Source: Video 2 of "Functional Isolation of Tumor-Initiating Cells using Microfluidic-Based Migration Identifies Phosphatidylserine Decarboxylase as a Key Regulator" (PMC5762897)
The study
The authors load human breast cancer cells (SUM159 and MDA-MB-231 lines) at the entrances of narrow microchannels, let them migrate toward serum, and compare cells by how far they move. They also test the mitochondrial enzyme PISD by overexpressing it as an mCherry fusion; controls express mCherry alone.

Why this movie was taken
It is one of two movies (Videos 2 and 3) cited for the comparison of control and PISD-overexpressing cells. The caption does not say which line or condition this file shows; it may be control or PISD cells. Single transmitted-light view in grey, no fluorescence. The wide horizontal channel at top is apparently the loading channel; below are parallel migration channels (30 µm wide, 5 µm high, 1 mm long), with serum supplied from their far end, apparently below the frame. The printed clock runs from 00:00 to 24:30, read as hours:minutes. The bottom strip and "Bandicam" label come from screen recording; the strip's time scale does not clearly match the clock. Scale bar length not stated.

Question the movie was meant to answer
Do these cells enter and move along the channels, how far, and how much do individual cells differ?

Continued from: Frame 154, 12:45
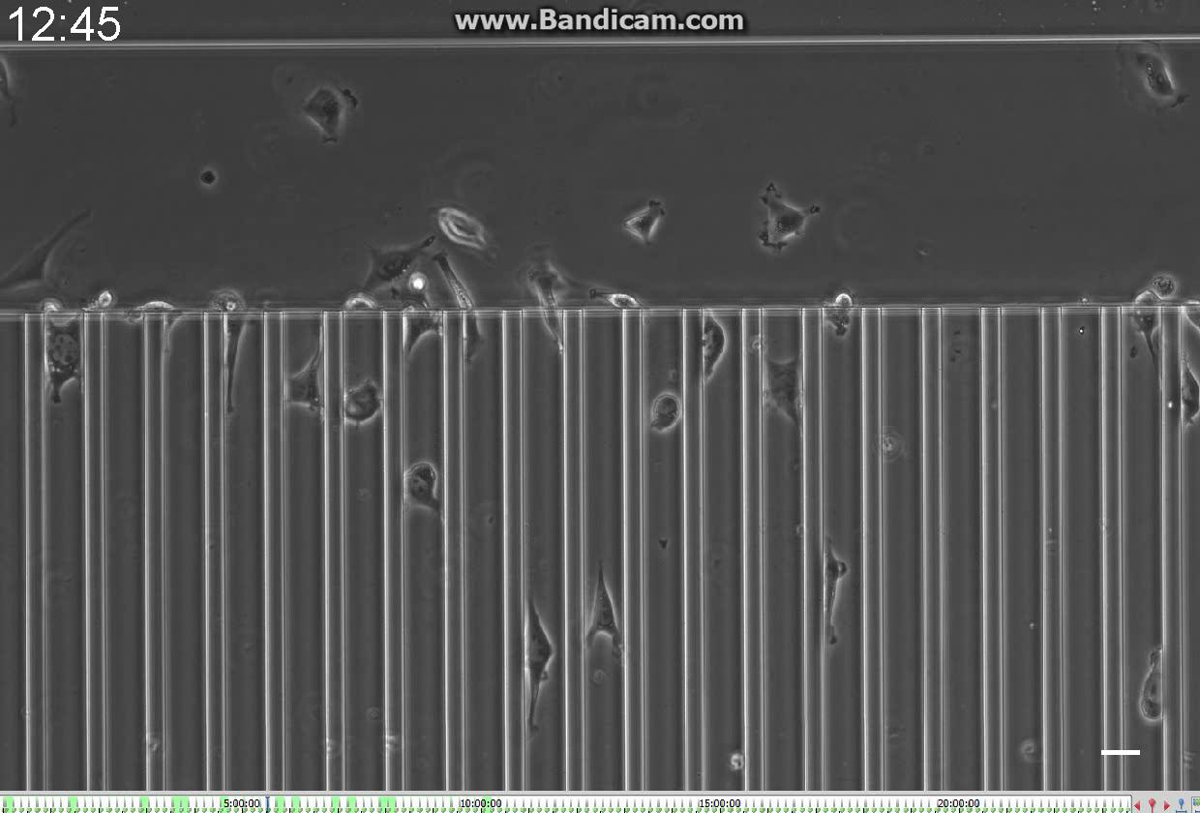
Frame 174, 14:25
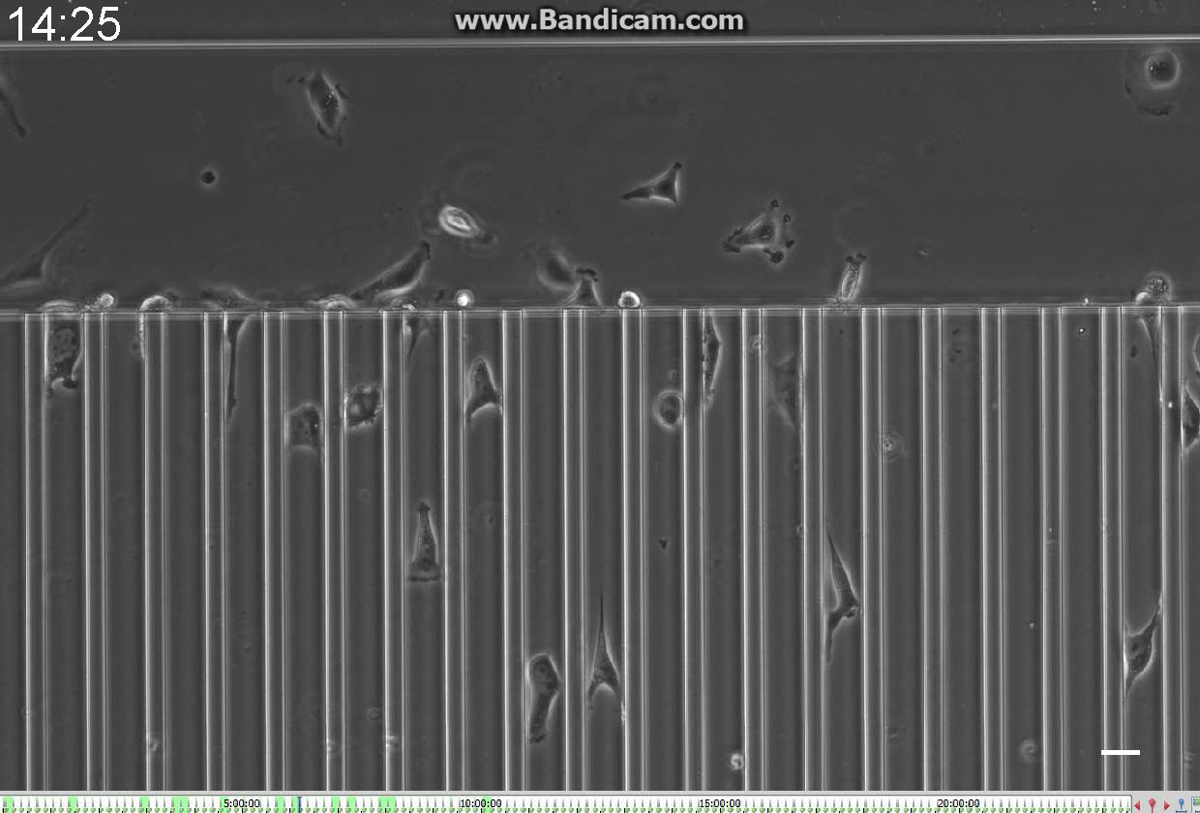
Two cells that were stretched across nearby mouths meet opposite fates, so aligning along a channel doesn't guarantee entry, which weakens my earlier suggestion. One draws its rear off the chamber floor by 13:35 and crawls on, its rear advancing about 75 µm in all. The other withdraws its arm into the chamber by about 13:35. Farther right, a third backs out completely. Rear release before the front slips probably separates these outcomes.

Deeper in, front and rear move out of phase. The middle-channel cell pulls in a long tail by 14:10, shifting its rear about 40 µm while its front barely advances, as myosin contraction against a held front would do. The two-pronged cell gains about 40 µm at its front. Left of the middle, the cell that completed entry around 09:05 spreads its leading edge from wall to wall and gains about 50 µm.

A stalled, rounded cell protrudes toward serum, then rounds up again without gain. The reversed cell continues about 30 µm toward the loading chamber, now with a process pointing that way, favouring a true polarity flip over passive recoil.

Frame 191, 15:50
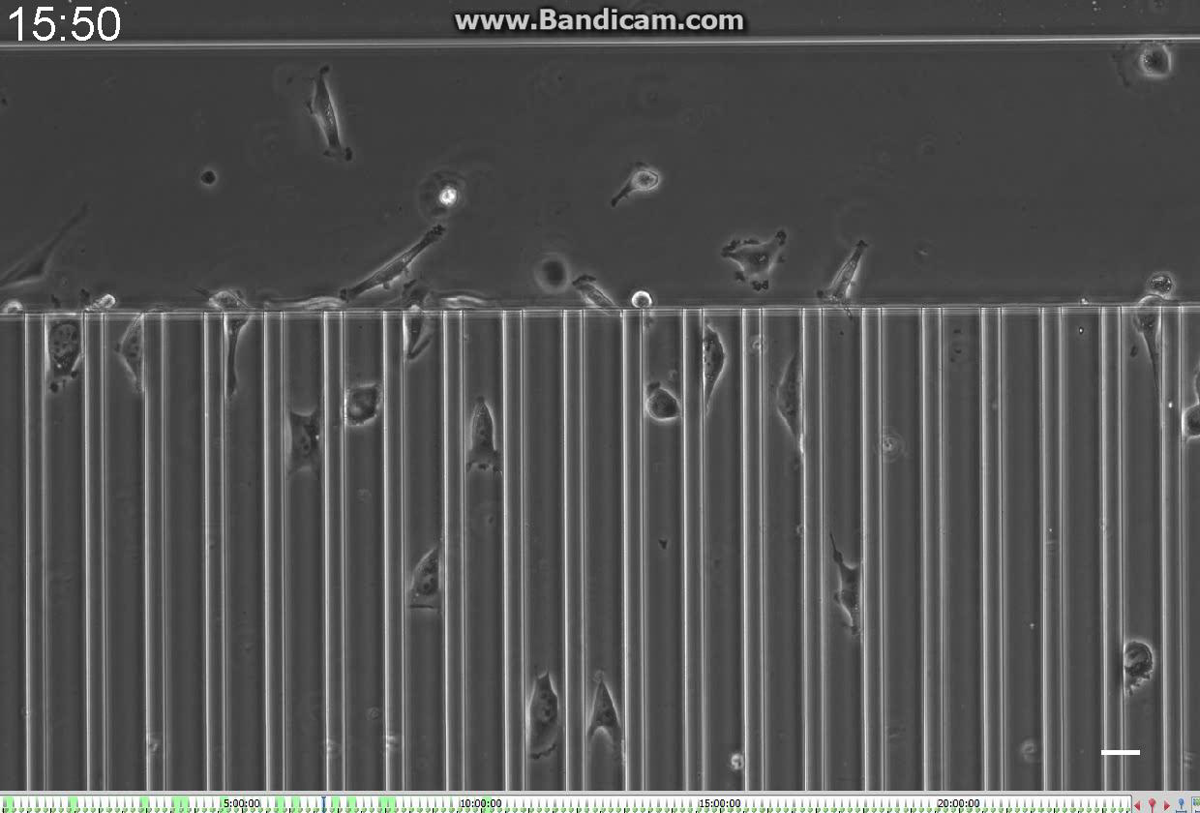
Rear retraction now outpaces front advance in these cells, so shape recovers more than distance grows. The two-pronged cell pulls in its long tail, moving its rear about 60 µm but its front only about half as far, consistent with rear adhesions yielding to myosin pulling against better-anchored prongs. The leftmost deep cell contracts to an oval by 14:55, then rebuilds a broad front with a net front gain of about 20 µm: polarity collapses and re-forms toward serum. A shallower cell keeps a spread front and narrow rear, advancing steadily by about 35 µm. Farther right, one deep cell's front recoils while its tail stays put.

The reversed cell stops its return, retracts the chamber-facing process and rounds with a ragged edge, so the reversed polarity did not last.

At the far left, a cell threads a thin arm inside and then brings in its whole body, while another's arm shortens at its mouth. A phase-bright round cell spreads along the entrance wall, whereas a chamber spindle rounds up; mitosis or detachment could explain the latter.

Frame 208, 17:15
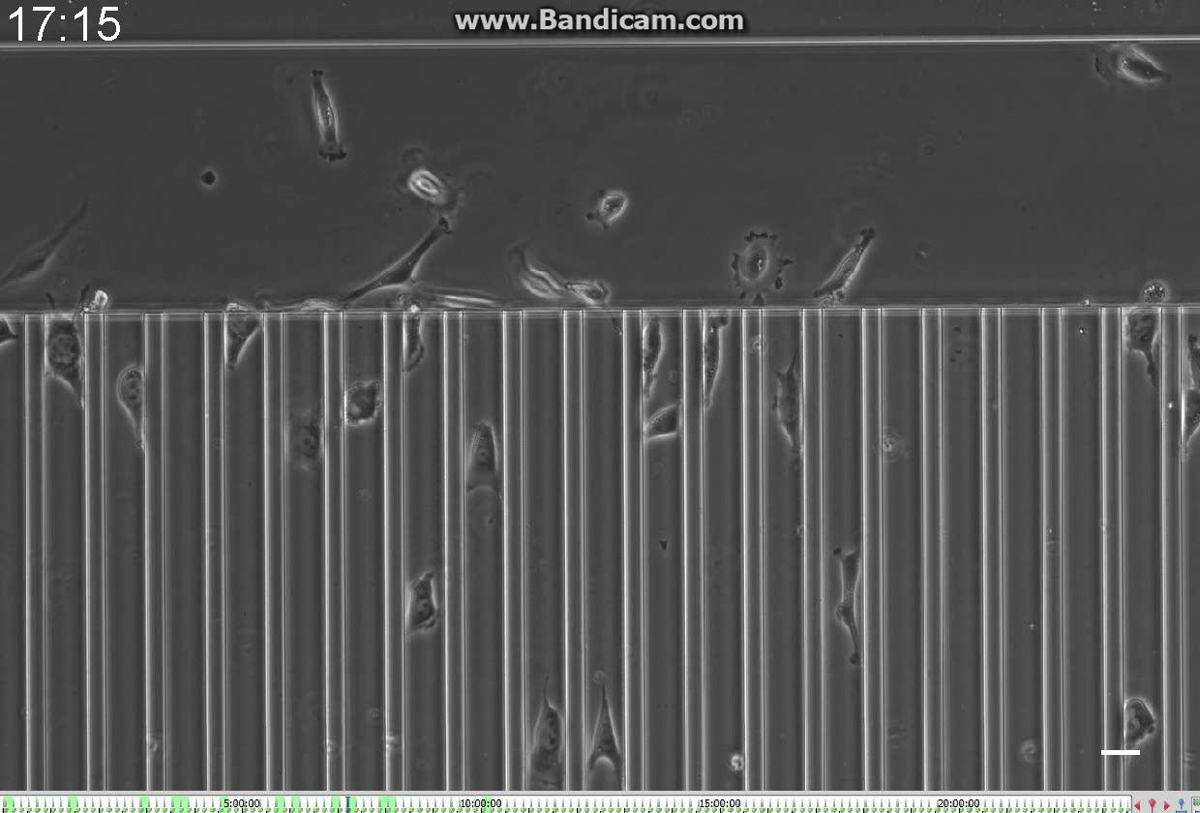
These cells now recover from failed states: ones that had rounded, stalled or reversed start moving again. The turned-back cell tapers toward serum and regains about 40 µm, so its reversal was a temporary polarity switch. A phase-bright round cell at a mouth disappears from there by 16:20 as a spread cell appears just inside. It probably slipped in while weakly attached, so nuclear squeezing need not be slow. The cell below it has meanwhile flattened from wall to wall, but barely advances.

At two other mouths, long arms shorten as bodies come inside, so here the front adhesions probably held under contraction. Near the left, one cell moves front and rear together by about 40 µm. The deep cell whose front had recoiled contracts by 16:20, then re-extends for about 20 µm net.

In the chamber, several rounded cells respread, excluding death for these. One spreads into a disc ringed with protrusions, presumably lacking a dominant front.

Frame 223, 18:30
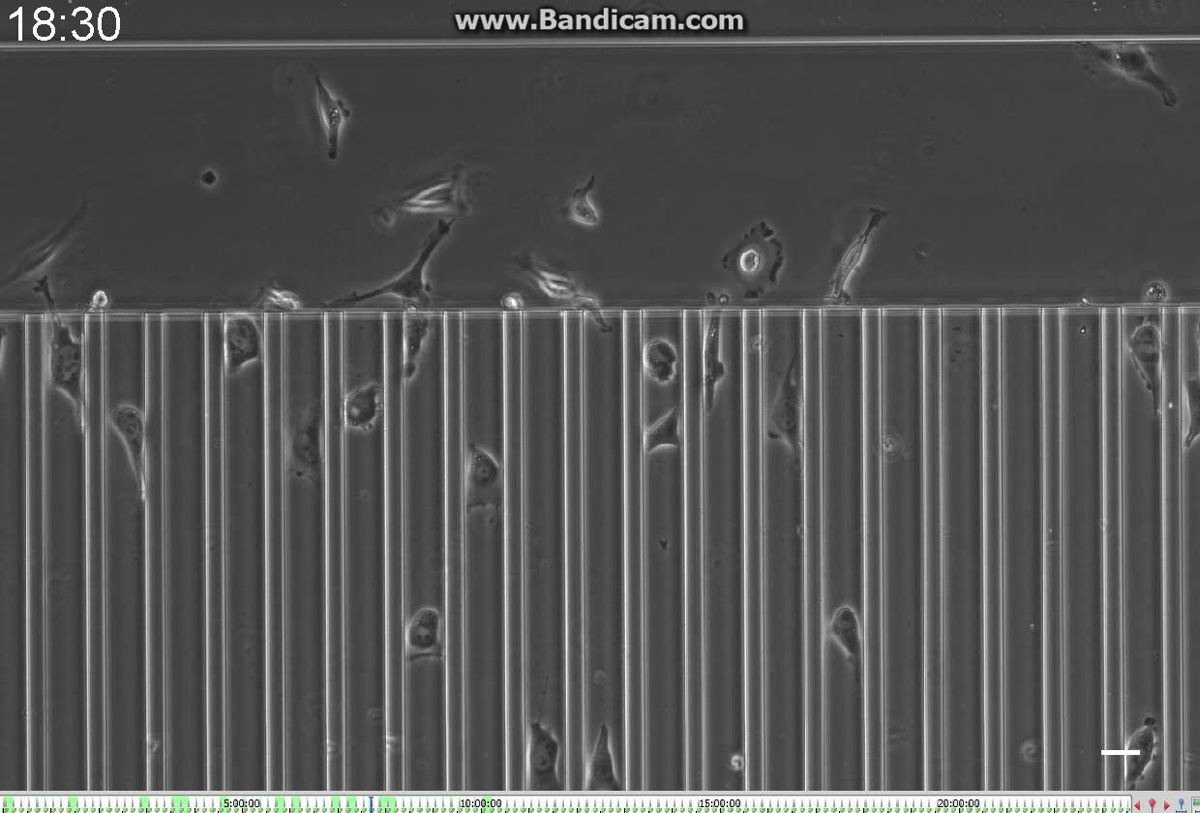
Contraction now consolidates earlier extensions: these cells gather up their rears more than they extend toward serum. A dumbbell-shaped deep cell first shifts its bulk to the rear, then draws in behind a thin leading process. Its rear travels about 40 µm but its front much less, consistent with myosin pulling against anchored front adhesions. A shallower cell at left shows the full crawling cycle, elongating by 17:40, then compacting for a front gain of about 35 µm. The two-pronged cell's front leaves view, so its distance is now a minimum. The turned-back cell advances its front by another 30 µm or so, supporting restored polarity.

Just inside one mouth, the upper of two cells sharing a channel shortens and rounds by 18:05. Mitotic rounding or collapsed adhesion fits, but no division is visible. The cell below stays pinned to both walls, gaining about 10 µm; opposing adhesions may hold it.

In the chamber, a spindle along the entrance rounds up, while a rounded cell spreads.

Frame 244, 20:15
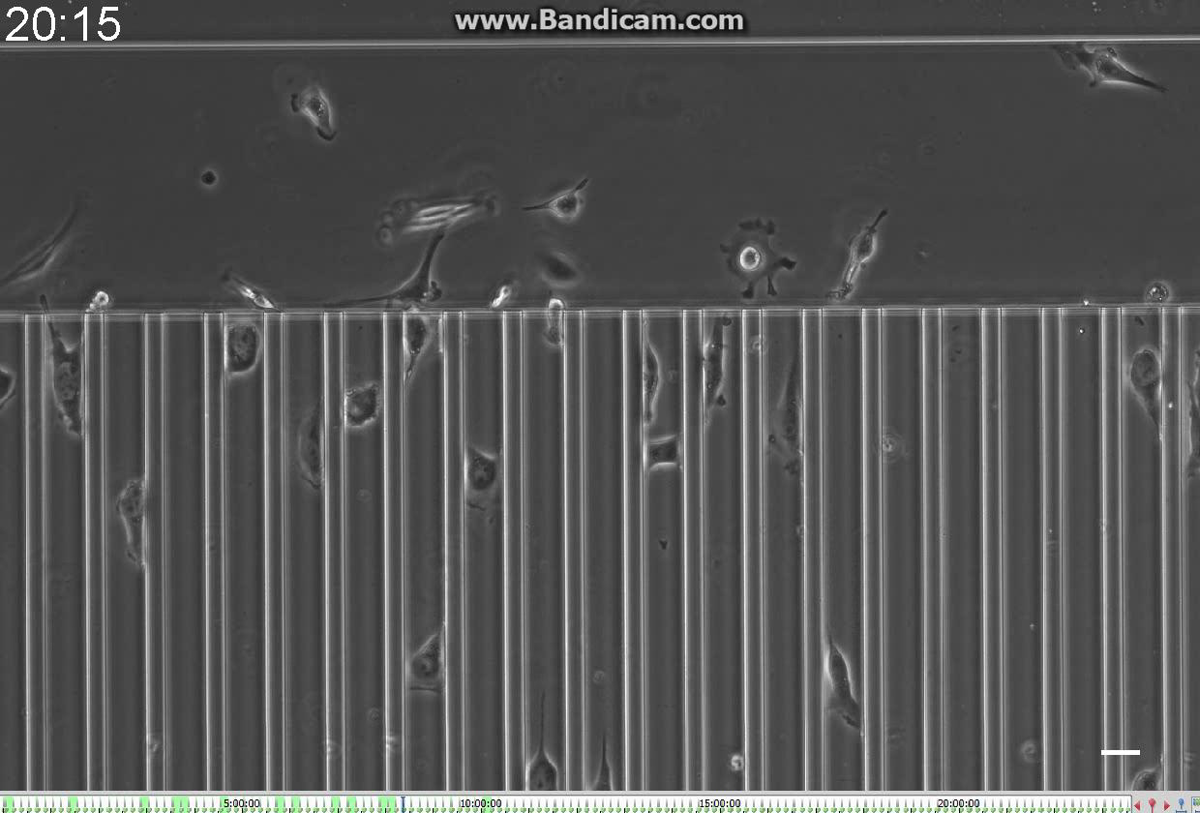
Progress now goes mainly to cells that keep one front and drag their rear after it. The second cell from the left gains about 50 µm (near 30 µm/h), compacting by 19:40 and then stretching again as it advances. Two deep cells carry their bodies toward serum ahead of thin tails, probably held by rear adhesions that have yet to release. Farther right, one gains about 35 µm at its front, advancing in every picture, and the turned-back cell is leaving view, so its recovered polarity lasts.

The rounded upper cell in the shared channel respreads by 20:00 into a wall-hugging spindle without dividing, favouring temporary adhesion collapse over mitosis. Below it, the pinned cell pulls taut between both walls, gaining only about 15 µm.

At a middle mouth, a cell withdraws its arm by 19:40, and what is probably the same cell then squeezes into the neighbouring channel. The disc-shaped chamber cell sharpens its rim into several arms, still without one dominant front.

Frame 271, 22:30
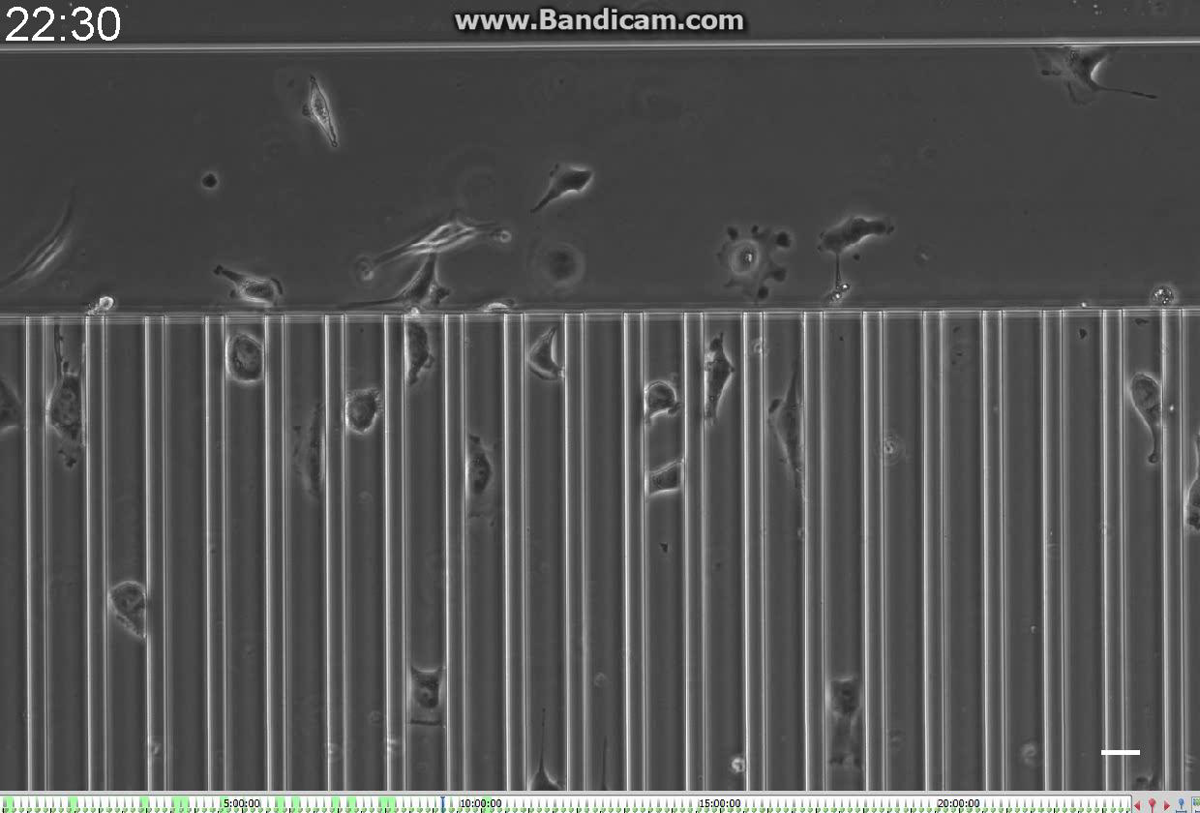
Adhesion release now sets how far these cells travel. The second cell from the left completes another crawling cycle: it stretches into a spindle by 21:45, then compacts by 22:10, moving its front about 50 µm and its rear about 75 µm. The deep cell to the right of middle draws in its tail and builds a broad, forked front, gaining about 30 µm. Two others are almost out of view, trailing thin tails.

The pinned cell in the shared channel turns from square to triangular by 21:45, as one wall contact yields while others hold, yet it gains only about 20 µm. Its upper neighbour collapses again by 20:40 and stays compact without dividing, further favouring unstable adhesion over mitosis.

The cell squeezing into a middle channel is fully inside by 20:40 and spreads against the wall, so confinement doesn't prevent reattachment. In the chamber, a spindle instead pulls away from the entrance, leaving a thin tether, while the disc-shaped cell keeps competing arms and stays put.

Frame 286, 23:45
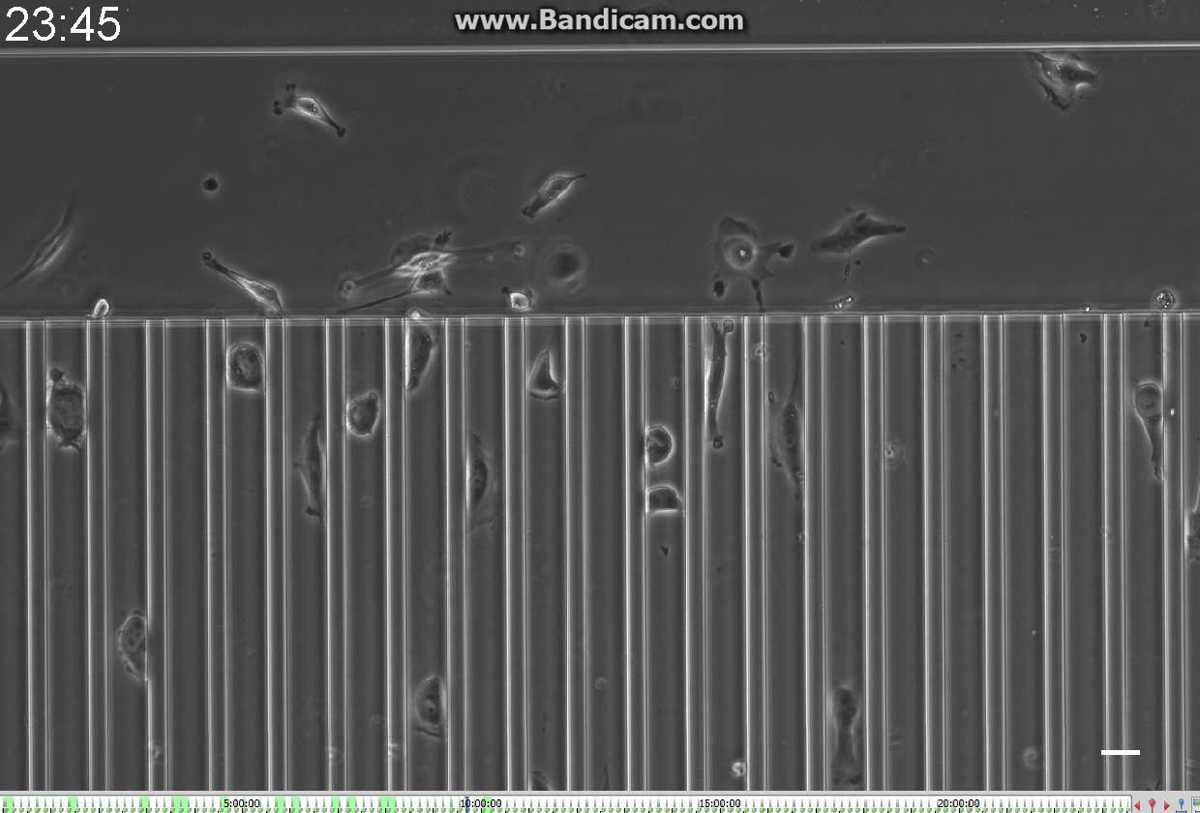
Compact cells can still travel, so rounding alone is a poor sign of stalling. In the shared channel, the upper cell sends a small process along one side wall by 22:55, then its rounded body follows by 23:20, gaining about 30 µm. Short-lived wall adhesion probably suffices for traction here. The pinned cell ahead gains only about 10 µm, still bridging both walls, so the gap between them closes.

Tail release does not always bring progress. Near the left, a cell drops its long tail by 23:20, but its front also recoils while the body barely moves, suggesting anchorage failed at both ends. The second cell from the left instead gains about 25 µm, and a cell near a right-of-middle mouth stretches both ways, adding little net travel.

In the chamber, the disc-shaped cell reduces its many arms to a few, one reaching toward the entrance, so polarity may be consolidating. A cell spread along the entrance rounds up by 23:45.

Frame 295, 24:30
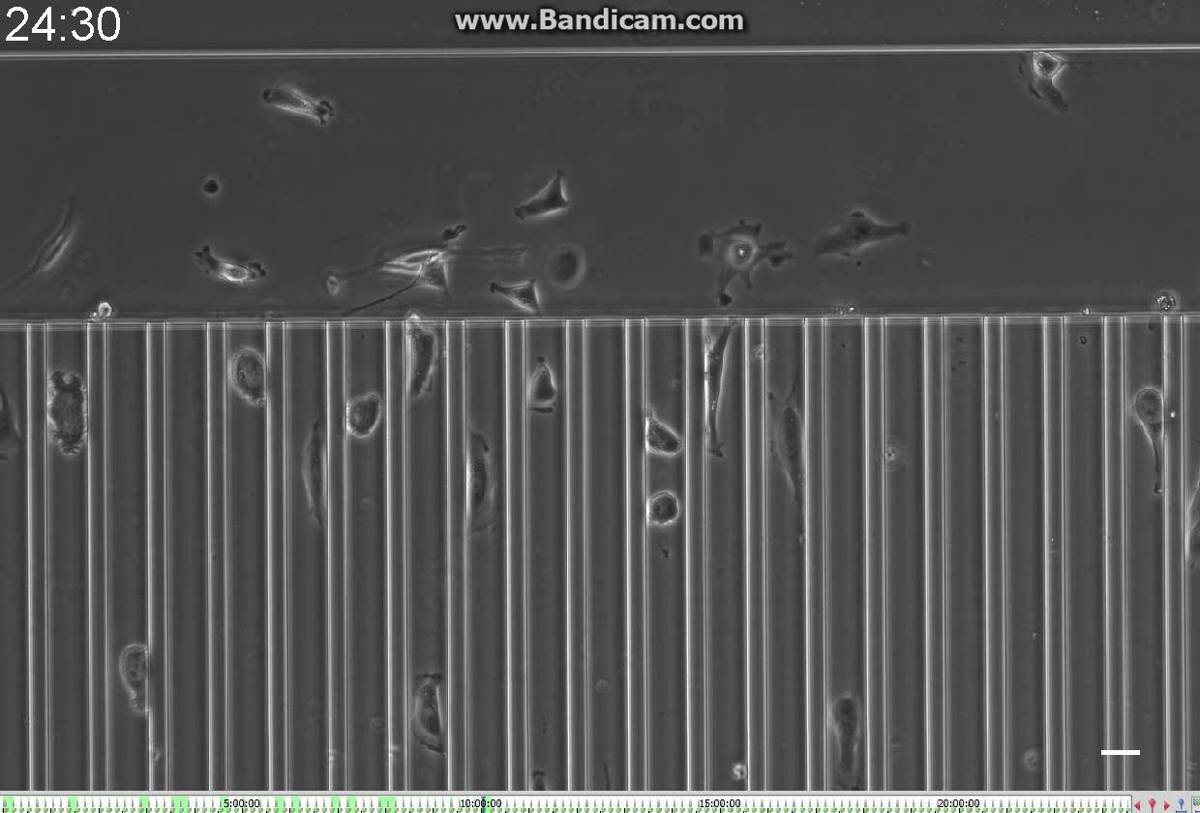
These cells finish the movie still trading adhesion states, with little net travel. In the shared channel the two neighbours swap: the pinned cell lets go of the walls and rounds by 24:10, while the compact upper cell spreads into a wall-contacting triangle by 24:30. The released cell shifts only about 10 µm and the upper one recoils slightly, so the gap reopens. Wall contact was therefore probably not the lower cell's only brake; a weak front could also limit it. Farther left, a deep cell moves front and rear together by about 25 µm.

In the chamber, a spindle lets go of the entrance, rounds by 24:10, then respreads with arms at both ends; the cell rounded at 23:45 also respreads. The disc-shaped cell withdraws its entrance-directed arm and regains several, so its apparent consolidation was temporary.

Overall, entry and travel differ widely among cells here. Fast leavers have only minimum distances, and this file alone cannot attribute the differences to PISD.

